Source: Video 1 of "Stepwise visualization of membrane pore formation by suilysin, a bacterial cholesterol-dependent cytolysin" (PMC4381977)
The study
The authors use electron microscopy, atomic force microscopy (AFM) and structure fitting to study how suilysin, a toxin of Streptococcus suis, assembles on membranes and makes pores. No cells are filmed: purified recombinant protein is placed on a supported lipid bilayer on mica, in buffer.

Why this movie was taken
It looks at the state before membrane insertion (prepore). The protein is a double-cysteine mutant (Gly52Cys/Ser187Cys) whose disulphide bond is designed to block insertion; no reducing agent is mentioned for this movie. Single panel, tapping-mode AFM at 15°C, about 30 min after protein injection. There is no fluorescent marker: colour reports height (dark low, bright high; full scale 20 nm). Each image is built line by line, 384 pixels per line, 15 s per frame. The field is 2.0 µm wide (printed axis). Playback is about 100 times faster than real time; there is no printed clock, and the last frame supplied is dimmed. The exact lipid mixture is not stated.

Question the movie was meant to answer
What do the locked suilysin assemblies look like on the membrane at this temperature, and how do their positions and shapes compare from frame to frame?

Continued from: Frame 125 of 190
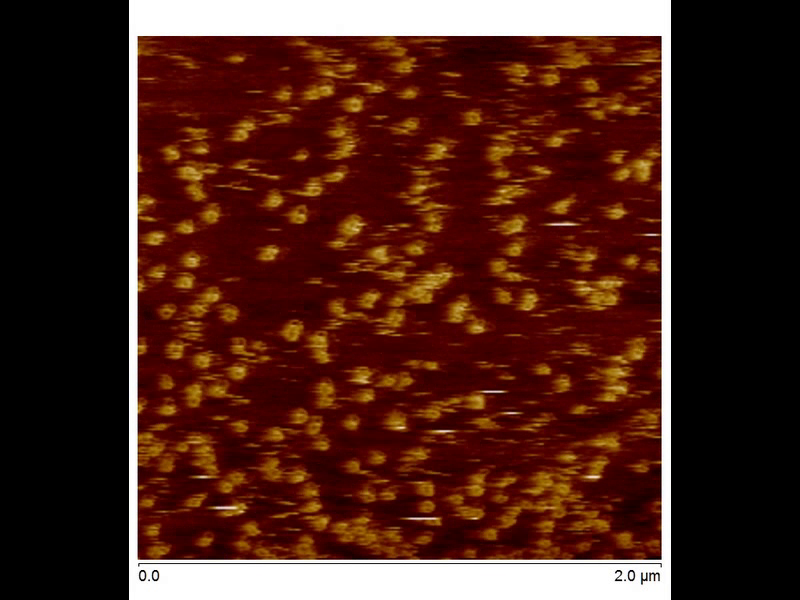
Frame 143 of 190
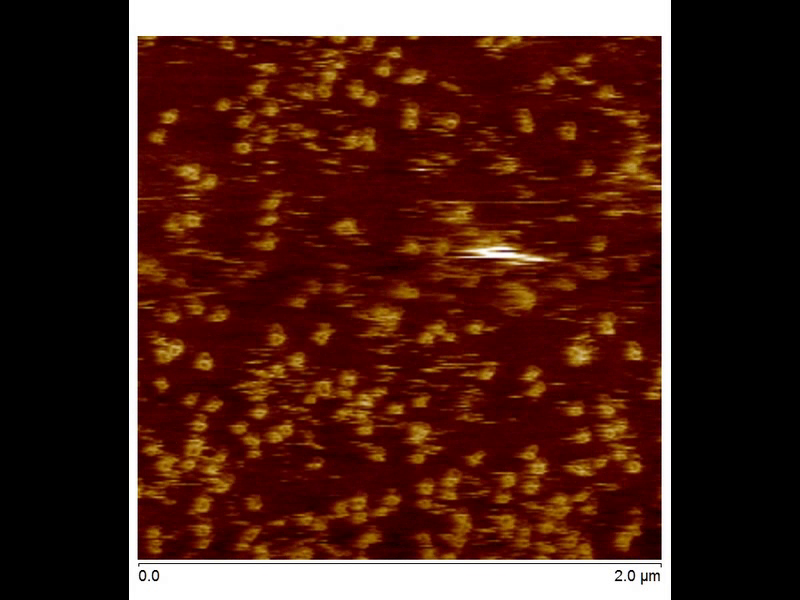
The locked suilysin prepores keep joining and parting as whole units, but fewer are now imaged whole. About 160 are resolved in a typical scan here, against about 190 in the first minutes, and more of the remaining protein appears as dashes. Some may have left the membrane or been swept from the field, while others may simply move too fast to be imaged intact.

The compact central cluster finished dispersing. Right of centre in the upper half, a column of neighbours broke into single rims, prepores gathered again slightly to the left, and that patch then loosened too. The bottom crowd packed tightly before opening into smaller groups of separate rims, so high local density still does not commit prepores to fusion.

The broad assembly left of centre above mid-height still marks an occupied site, making it one of the most durable traps. The two smaller assemblies beside it have given way to a short column, with one member near an old position.

A new streaky object right of centre reaches the top of the height scale. It is probably loose aggregate dragged by the tip, or a tip disturbance, rather than a new assembly state. The blurred assemblies just below it may be imaged poorly for the same reason, whereas clear, tall rims lower down still give no sign of insertion.

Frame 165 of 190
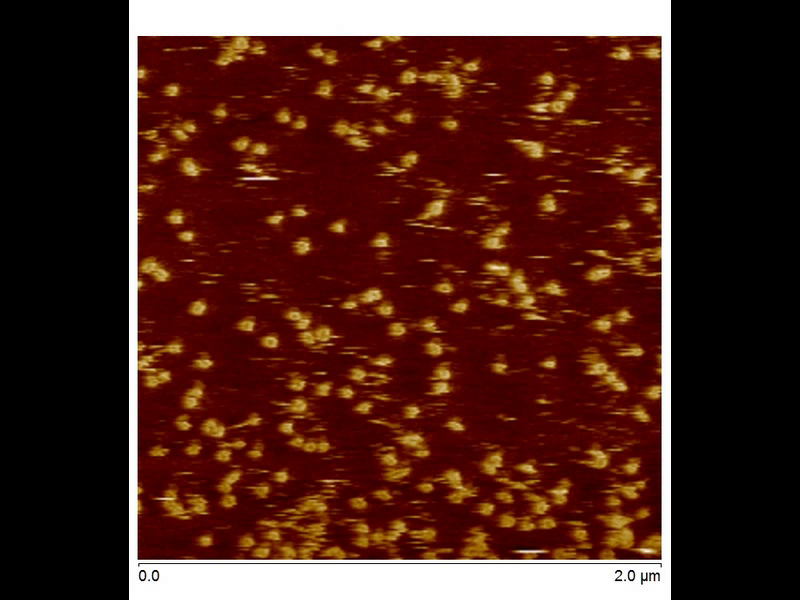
The locked suilysin prepores show several long-held positions, and they differ in how firmly they hold. Left of centre, just below mid-height, one ring stays at nearly the same place, while the site to its right stays occupied most of the time, briefly empties and is occupied again. Near the left and right edges, also below mid-height, two single assemblies keep their positions scan after scan. Local traps in the bilayer or mica would explain this, with either the same prepore returning to an emptied site or another replacing it.

The broad assembly above mid-height left its site within one scan at the start of the interval and bare bilayer took its place. Even one of the most durable traps can therefore release its occupant; the small assembly there now is probably a newcomer.

Right of centre, scattered prepores gathered into a group of separate rims, which then stretched into a loose oblique chain, again without merging. The streaky object is gone without a visible successor, consistent with loose aggregate or a tip disturbance. Many singles now look sharper, narrower and still tall, probably through better tracking or a sharper tip, with no sign of insertion.

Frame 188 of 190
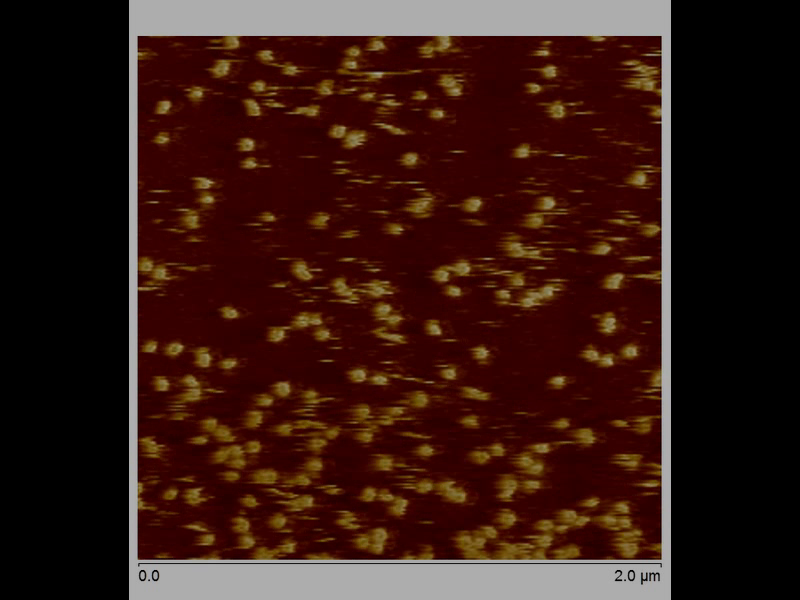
The locked suilysin prepores stay mobile and weakly associated to the end of the recording. Toward the lower right, separate rims drew into a dense corner patch, then neighbours formed a broader, looped crowd to its left. That crowd opened again before its members regrouped into short chains and a packed bottom cluster. Contacts between complete oligomers therefore still seem exchangeable, with diffusion probably helped by the tip.

A pair at the left edge, just above mid-height, marks a site occupied through most of the interval, so a local trap in the bilayer or mica is likely, though members may exchange. The held pair from my last note cannot be matched securely now.

The last image is a held scan fading out, so its dimness and lack of motion show neither insertion nor arrest. Before the fade, assemblies remained tall, several with rims. Together, these scans fit a disulphide that permits ring or arc assembly while holding prepores above the membrane, but AFM height alone cannot prove that no bilayer was breached.

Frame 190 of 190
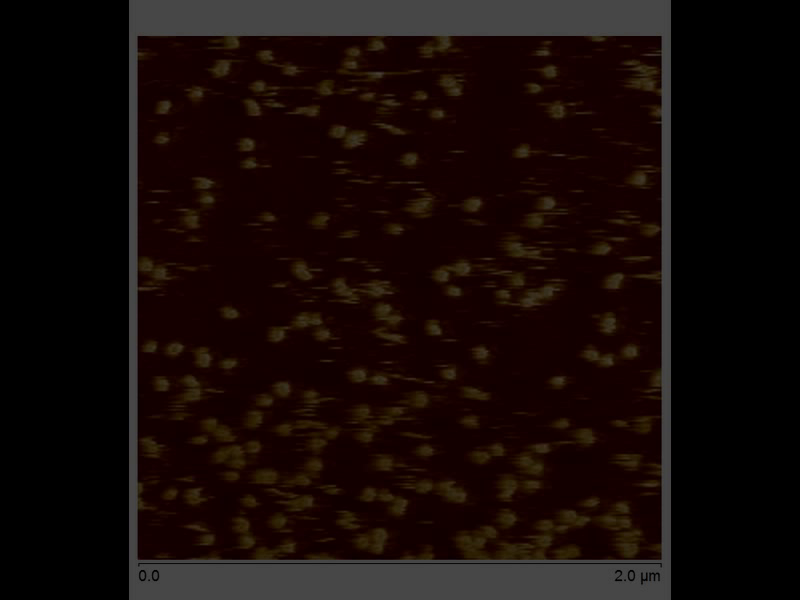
The suilysin prepores give no new information here: the same scan is held while it fades, with every ring, chain and streak in the same place, down to the three-assembly arc near the right edge. The darkening affects the frame border as well as the protein, so it reports neither height loss nor insertion, and the stillness is not arrest.

The scan still records both behaviours at once. Rounded prepores, some with a lower centre, held still long enough to be imaged whole, while short dashes between them probably come from assemblies that moved, or were pushed by the tip, between lines. The movie therefore ends with locked oligomers still separate and apparently mobile. It cannot show that the disulphide alone holds them there; releasing it with a reducing agent and watching for collapse would test that.

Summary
Suilysin binds membrane cholesterol and oligomerises into arcs and rings. From work on related toxins, pore formation then needs domain 2 to collapse and domain 3 to unfold into the bilayer, the step this disulphide is designed to block. Assembly itself is not seen: at frame 1, about 30 min after injection, tall oligomers already cover the bilayer. Each 15 s scan is shown for about three movie frames, so the 190 frames hold 61 scans, about 15 min. Most oligomers move: about 30% keep their place (within 20 nm) from one scan to the next beyond chance, about 11% over 2.5 min and almost none over 7.5 min. They gather and part as apparently whole units: packed rims at frame 31 (2.5 min), a column near the right edge at frame 64 (about 5 min), dispersed by frame 76 (about 6 min), and a central crescent at frame 76 that broke up by frame 91 (7.5 min). A few sites hold oligomers far longer. The number resolved per scan falls from about 190 to about 145. Heights read roughly a tenth lower around frames 79-121, then recover, so no lasting height loss appears; the end is a held, fading scan.

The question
Partly answered. Locked assemblies are separate, tall particles, apparently 50-60 nm wide including tip broadening. Many show a rim around a low centre, clearest at frames 31 (bottom) and 125 (lower left), so they are ring-like, perhaps with some arcs. Most positions are redrawn within a minute, while the assemblies that stay show no common shift, so this is not stage drift. Individual shapes often blur or break into dashes, as expected if the assemblies move during a scan. Mobility alone does not prove the prepore state, since inserted streptolysin O oligomers also diffuse (PMC9884259). The movie therefore shows mobile prepore-like oligomers, but not reliable tracks for most, the arc-to-ring ratio, intact lipid beneath, or that the disulphide alone prevents insertion.

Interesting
1. Some sites hold oligomers and may be refilled. Four small sites are occupied in more than half of all scans, against at most a fifth expected by chance. One left of centre was occupied in every scan for about 9 min (frames 31-143), then emptied within one scan; one near the right edge held for over 5 min (frames 103-171). Isolated oligomers are held at least as well as crowded ones, so crowding is not the main cause. Bilayer defects or mica contact could trap them, or a few may be partly inserted. Sure of the sites, unsure of the cause. Test: map the bilayer before adding toxin, repeat on a cushioned bilayer, and track labelled oligomers.

2. Crowded oligomers touch and separate without visible fusion (frames 31, 76-91, 97-109). Contacts between oligomers may be much weaker than those within them, with incomplete arcs rarely joining. Fairly sure of reversibility, less sure about arcs. Test: vary ionic strength, density and tip force, and count arcs and rings by electron microscopy.

3. Oligomers stay denser in the lower field in every scan although individuals move, and both halves lose resolved oligomers, mainly between about frames 76 and 150. Uneven lipid, restricted diffusion or tip sweeping could maintain the gradient; desorption, removal by the tip or faster motion could explain the loss. Sure of the pattern, low confidence in the cause. Test: rotate or reverse the scan, image a wider and an unscanned field, and compare with tip-free fluorescence tracking.

